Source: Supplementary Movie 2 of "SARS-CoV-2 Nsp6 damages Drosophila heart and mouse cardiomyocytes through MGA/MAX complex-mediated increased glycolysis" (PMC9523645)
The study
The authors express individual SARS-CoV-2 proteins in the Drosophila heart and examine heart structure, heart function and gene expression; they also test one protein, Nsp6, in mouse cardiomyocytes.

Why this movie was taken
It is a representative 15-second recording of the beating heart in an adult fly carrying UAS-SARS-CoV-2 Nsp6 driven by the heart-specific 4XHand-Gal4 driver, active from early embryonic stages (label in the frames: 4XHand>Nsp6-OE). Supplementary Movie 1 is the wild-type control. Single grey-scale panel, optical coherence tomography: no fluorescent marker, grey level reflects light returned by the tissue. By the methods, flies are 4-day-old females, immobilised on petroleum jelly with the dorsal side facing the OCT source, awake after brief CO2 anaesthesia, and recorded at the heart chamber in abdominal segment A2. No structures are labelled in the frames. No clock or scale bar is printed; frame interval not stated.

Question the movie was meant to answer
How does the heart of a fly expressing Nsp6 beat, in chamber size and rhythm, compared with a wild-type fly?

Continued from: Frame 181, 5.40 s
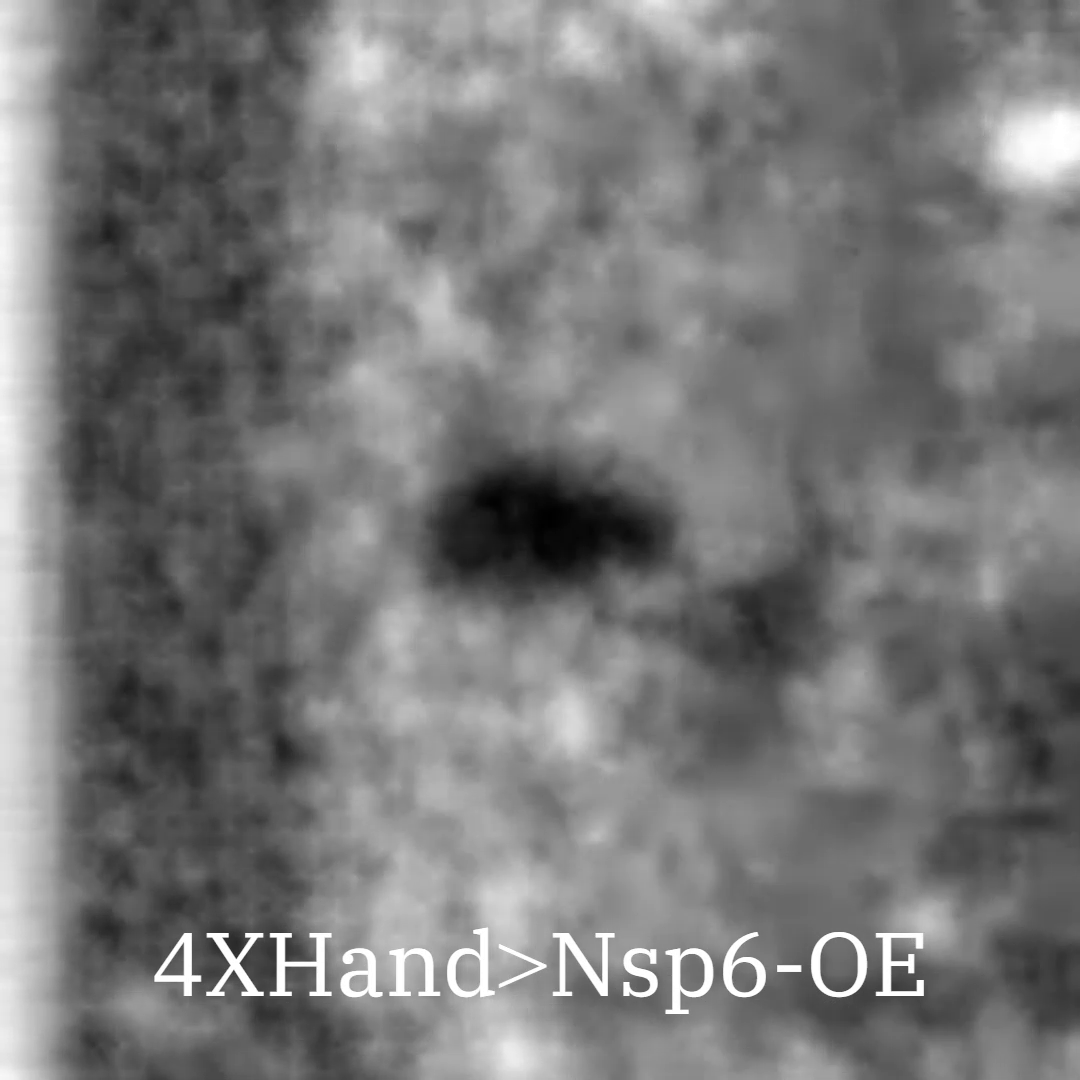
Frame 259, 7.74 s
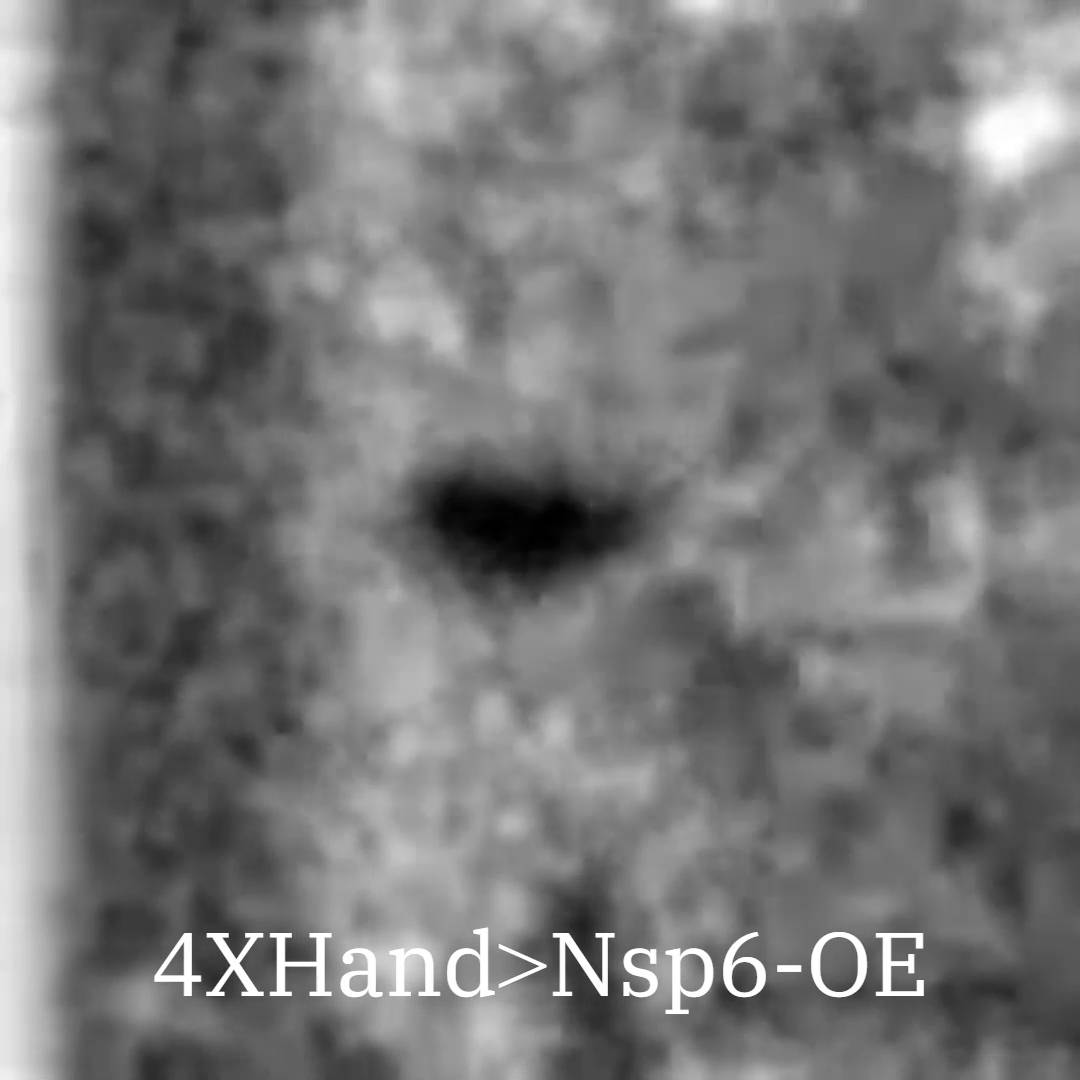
The heart has sped up. Since 5.40 s it contracts about 3.8 times per second, against about three before, with beats spaced roughly 0.24 to 0.30 s apart. Each opening is shorter, and the open lumen is some 15 to 20% smaller in area than in the long opening at 5.13 s, as expected if there is less time to fill. The pacemaker may be firing faster, or the beat may have changed direction; the single plane cannot tell.

The beat shown here also empties the chamber more fully than the one at 5.28 s. The lumen stays well open for about a tenth of a second. The cardiomyocytes then squeeze it over roughly 0.18 s, first mainly narrowing it, then shortening it, to about 40% of its length and width. Refilling takes only about 0.06 s, so relaxation outpaces contraction here, which suggests prompt calcium removal and elastic recoil despite Nsp6. The smallest lumen is faint but still visible, though blur could hide how nearly it closes.

Farther from the heart, a dark space absent at 5.40 s appears soon after 6 s and persists through several beats. A neighbouring organ or hemolymph pocket has probably shifted independently of the heart.

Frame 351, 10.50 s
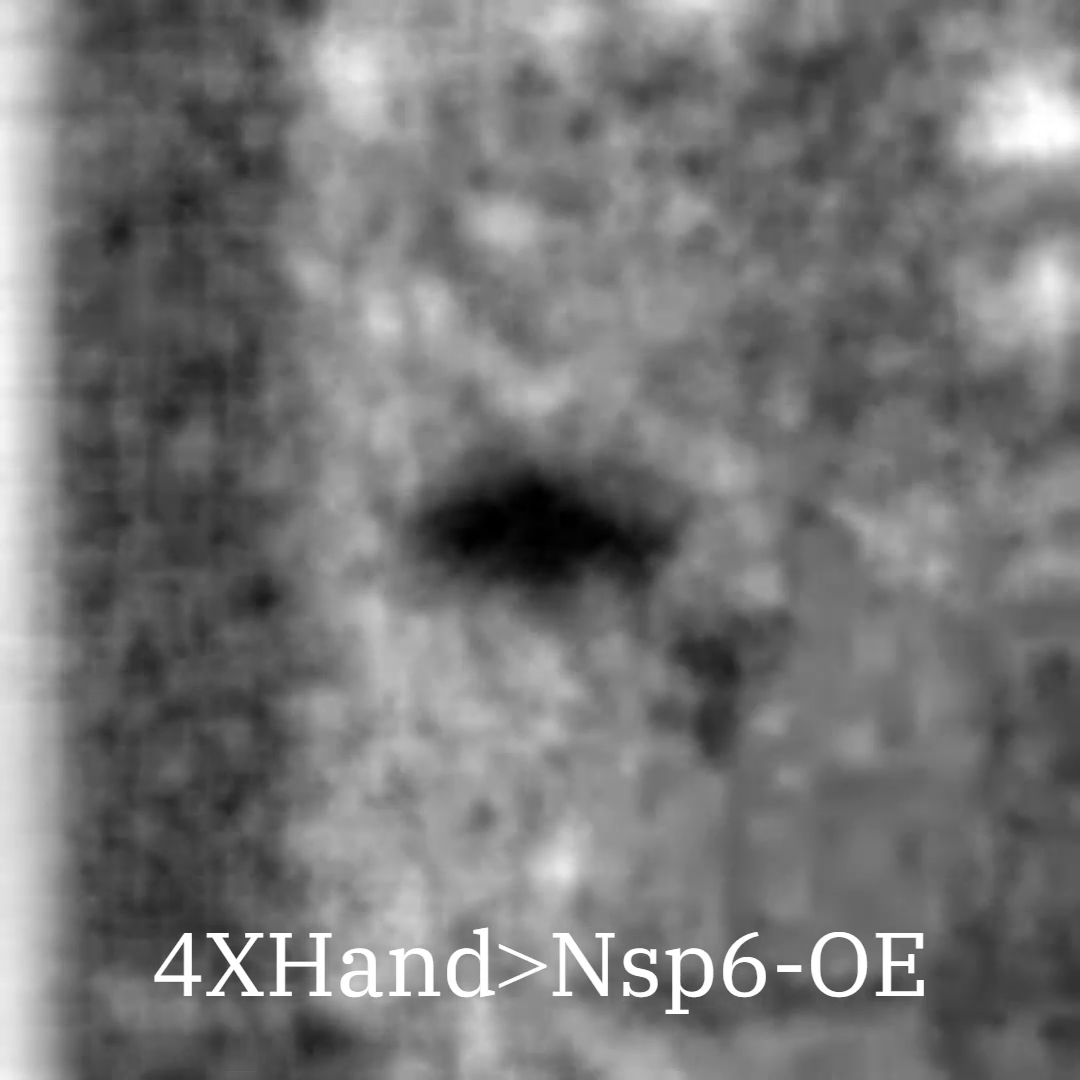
The Nsp6-expressing heart drops out of its fast run and its timing becomes uneven. Beats come 0.18 to 0.33 s apart until about 9.3 s, then one cycle stretches to nearly 0.5 s, with the chamber held open until about 9.6 s and reaching its largest size so far. A quick beat follows it. Openings after about 8.2 s are mostly larger than during the fast run, and the lumen at 10.17 s is about 30% larger in area than at 7.74 s. Longer filling could account for much of this; it is not yet evidence of lasting stretch.

In the latest beat the cardiomyocytes empty the chamber in two steps. The lumen narrows to little more than half its width within about 0.03 s, pauses, then shrinks to a faint remnant by about 0.12 s. The same uneven emptying appeared at 2.76 s, so it is probably real, perhaps because neighbouring segments of the tube contract slightly out of step.

Most refilling takes another 0.09 to 0.12 s, followed by slight lengthening, so the very fast relaxation at 7.74 s was not a constant feature. Calcium removal and recoil presumably still finish in time for each beat.

The more distant dark space has gone, consistent with a neighbouring organ or hemolymph shifting.

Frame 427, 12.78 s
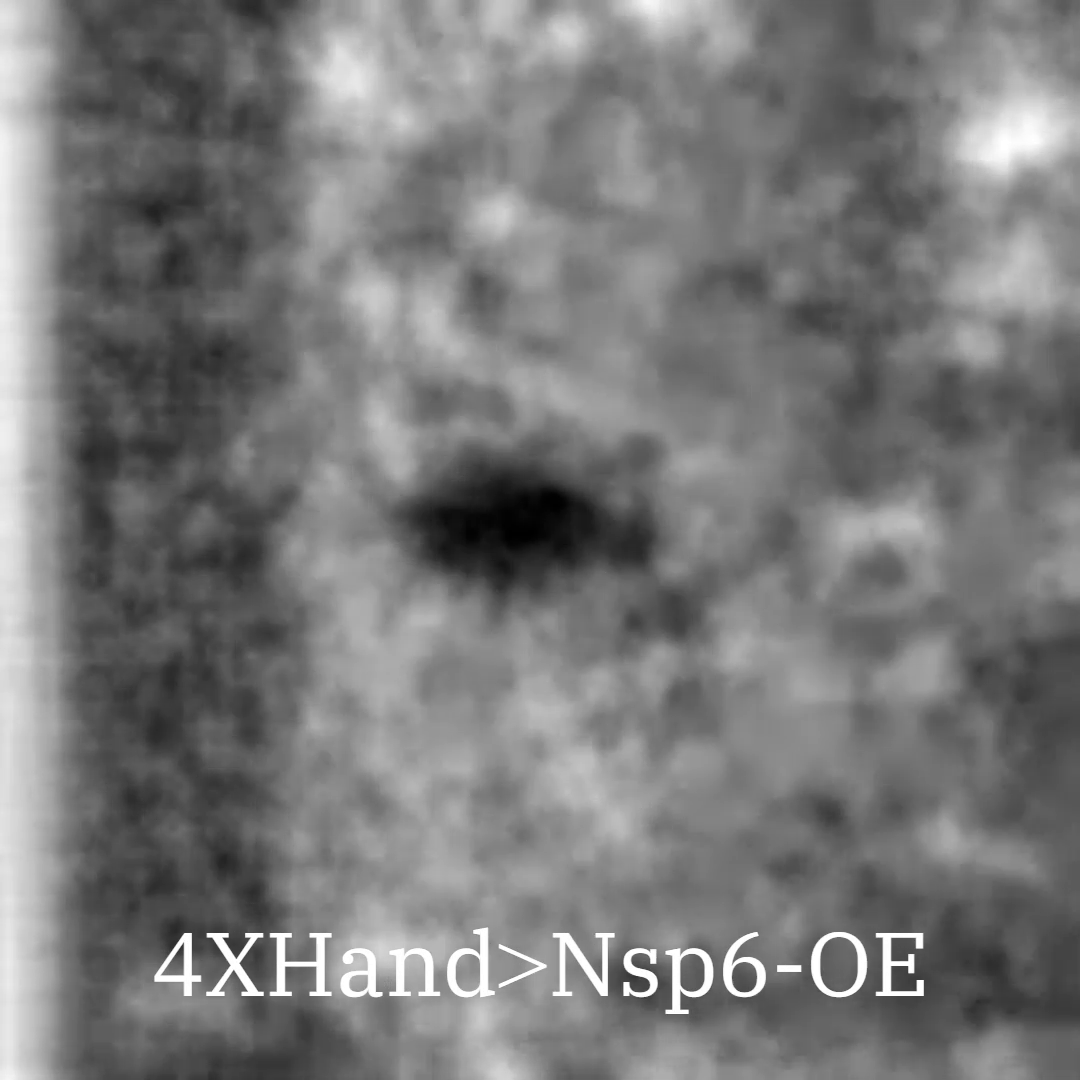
The Nsp6-expressing heart shows another lapse in rhythm and then recovers. Between 10.3 and 11.5 s it beats only about 2.4 times per second. From about 11.1 s the chamber stays wide open for over 0.3 s, and the contraction that ends this pause is incomplete, leaving a lumen almost half the open area. A shorter cycle follows, and by 12.5 s beats again come every 0.24 to 0.30 s. Delayed pacemaker firing, or a change in beat direction, could cause such a pause. The open lumen at 12.51 s is slightly smaller than at 10.50 s, so the larger openings did not become lasting dilation.

In the latest beat the cardiomyocytes hold the chamber open for about 0.06 s, then do most of the squeeze within the next 0.06 s, cutting the lumen's length and width by about a third or more. A slower last phase leaves a faint remnant. This fast-then-slow emptying has now recurred, though the pause seen at 10.50 s is less clear. Refilling starts slowly, then the lumen widens sharply within about 0.03 s and its deep end extends last. Myofibril release, followed by recoil of the wall and its suspensory attachments, could produce that order.

The deeper cleft is smaller and fainter than at 10.50 s, so it remains a poor guide to heart phase.

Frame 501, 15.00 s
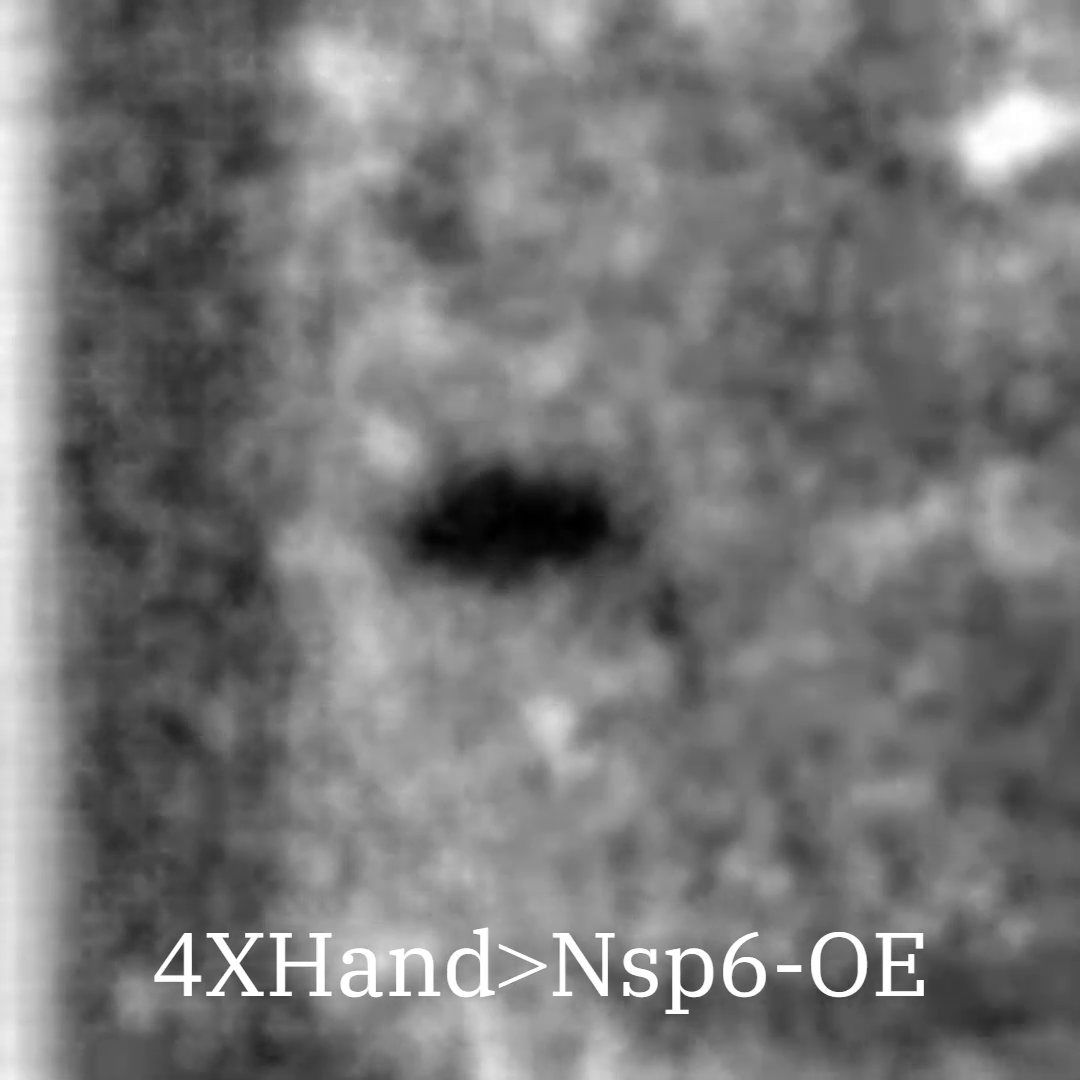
The Nsp6-expressing heart ends the recording still beating, with an open chamber close to its 12.78 s size and a cycle of about 0.3 s. The pace over this stretch averages just over three beats per second, without another long pause. One contraction, near 13.6 s, is incomplete and leaves about half the open lumen before the chamber reopens; the others squeeze it to between about a seventh and a quarter. The cardiomyocytes therefore show occasional weak beats, but no progressive stretching or steady loss of squeeze.

The last contraction is more gradual than the one at 12.6 s. The lumen narrows and then shrinks over about 0.15 s to a small, faint remnant. The earlier fast-then-slow emptying therefore varies between beats. Most refilling takes the next 0.06 to 0.09 s: the lumen first broadens, then its deep end extends over another 0.06 s. That order has now recurred, so the deep wall may relax later or recoil more slowly, although motion through the imaging plane could mimic this. Calcium removal is presumably fast enough for each beat.

The chamber never visibly closes, but blur limits that conclusion. Whether Nsp6 enlarges the chamber, weakens emptying or alters rhythm still needs the wild-type movie.

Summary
The fly heart is a muscular tube that moves hemolymph through an open circulation. Its cardiomyocytes squeeze the lumen, then relax as the wall and its attachments recoil. In this Nsp6-expressing fly, the A2 chamber beats throughout the 15 s, about 48 times, or 3.2 per second. The lumen is open at 0.00 s, clearly reduced at 0.24 s and open again in later cycles, including at 2.76, 10.50 and 15.00 s. A typical contraction takes about 0.15 s and leaves roughly a fifth of the open area.

The pace is not stable. It is about 3.0 beats per second until 5.3 s, 3.8 from then to about 7.4 s, 2.6 between 9.3 and 11.5 s with two cycles of nearly 0.5 s, and then about 3.3. There is no prolonged arrest. A few contractions are incomplete, leaving about 40 to 50% of the open area (4.26, 11.55 and 13.59 s). The open lumen is larger around 9.5 to 11.4 s, then returns, so there is no steady enlargement. Calcium cycling was never imaged, so its role in the timing is inferred.

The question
The two movies answer this partly. The wild-type heart in Supplementary Movie 1 beats at about five per second during its first 5 s, more evenly than this one, and its lumen shrinks to about a tenth of its open area or less. The Nsp6 heart is therefore slower, less regular from beat to beat and less completely emptied than the control during that active run. In earlier work, awake wild-type flies imaged the same way closed the chamber almost fully, with fractional shortening near 96% [PMC2740824], so the visible remnant here probably reflects weak emptying, although blur and movement through the plane could contribute.

Two cautions apply. The control is not steadily rhythmic: it shows only brief, smaller openings between about 5.3 and 6.8 s, and almost no open lumen from about 9.5 to 13.3 s, whether from a pause in a contracted state or from the heart leaving the plane. And chamber size cannot be compared, since neither movie has a scale bar; the control's open lumen fills more of its frame, so this pair does not show an enlarged Nsp6 heart. One fly per genotype cannot establish an effect.

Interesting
1. The chamber stays open longer in some cycles (around 5.1, 9.5 and 11.3 s) between faster runs. Longer cycles tend to have larger openings and less complete squeezes. More filling time could explain the size; pacemaker variability, delayed activation or reversal of beat direction, which occurs periodically in intact adult flies [PMC5362267], could explain the timing. I am fairly sure of the pattern, not the cause. Imaging two segments with a cardiac calcium sensor, in both genotypes, would separate these.

2. The deep end of the lumen extended last in two sampled beats, and emptying was sometimes stepped. The wall may relax unevenly because of its tethering or unsynchronised cells. I have low confidence; faster three-dimensional imaging with labelled myocardium and alary muscles would test it.

3. The heart, the edge of the bright tissue above it and deeper tissue all shift the same way between 0.00 and 15.00 s, by about 3 to 4% of the field, so the heart keeps roughly its depth beneath that edge. The abdomen may be changing shape through body-wall muscle or hemolymph pressure, or the fly may simply be moving. The shift is fairly clear, its cause is not; wider imaging that tracks cuticle and organs would help.

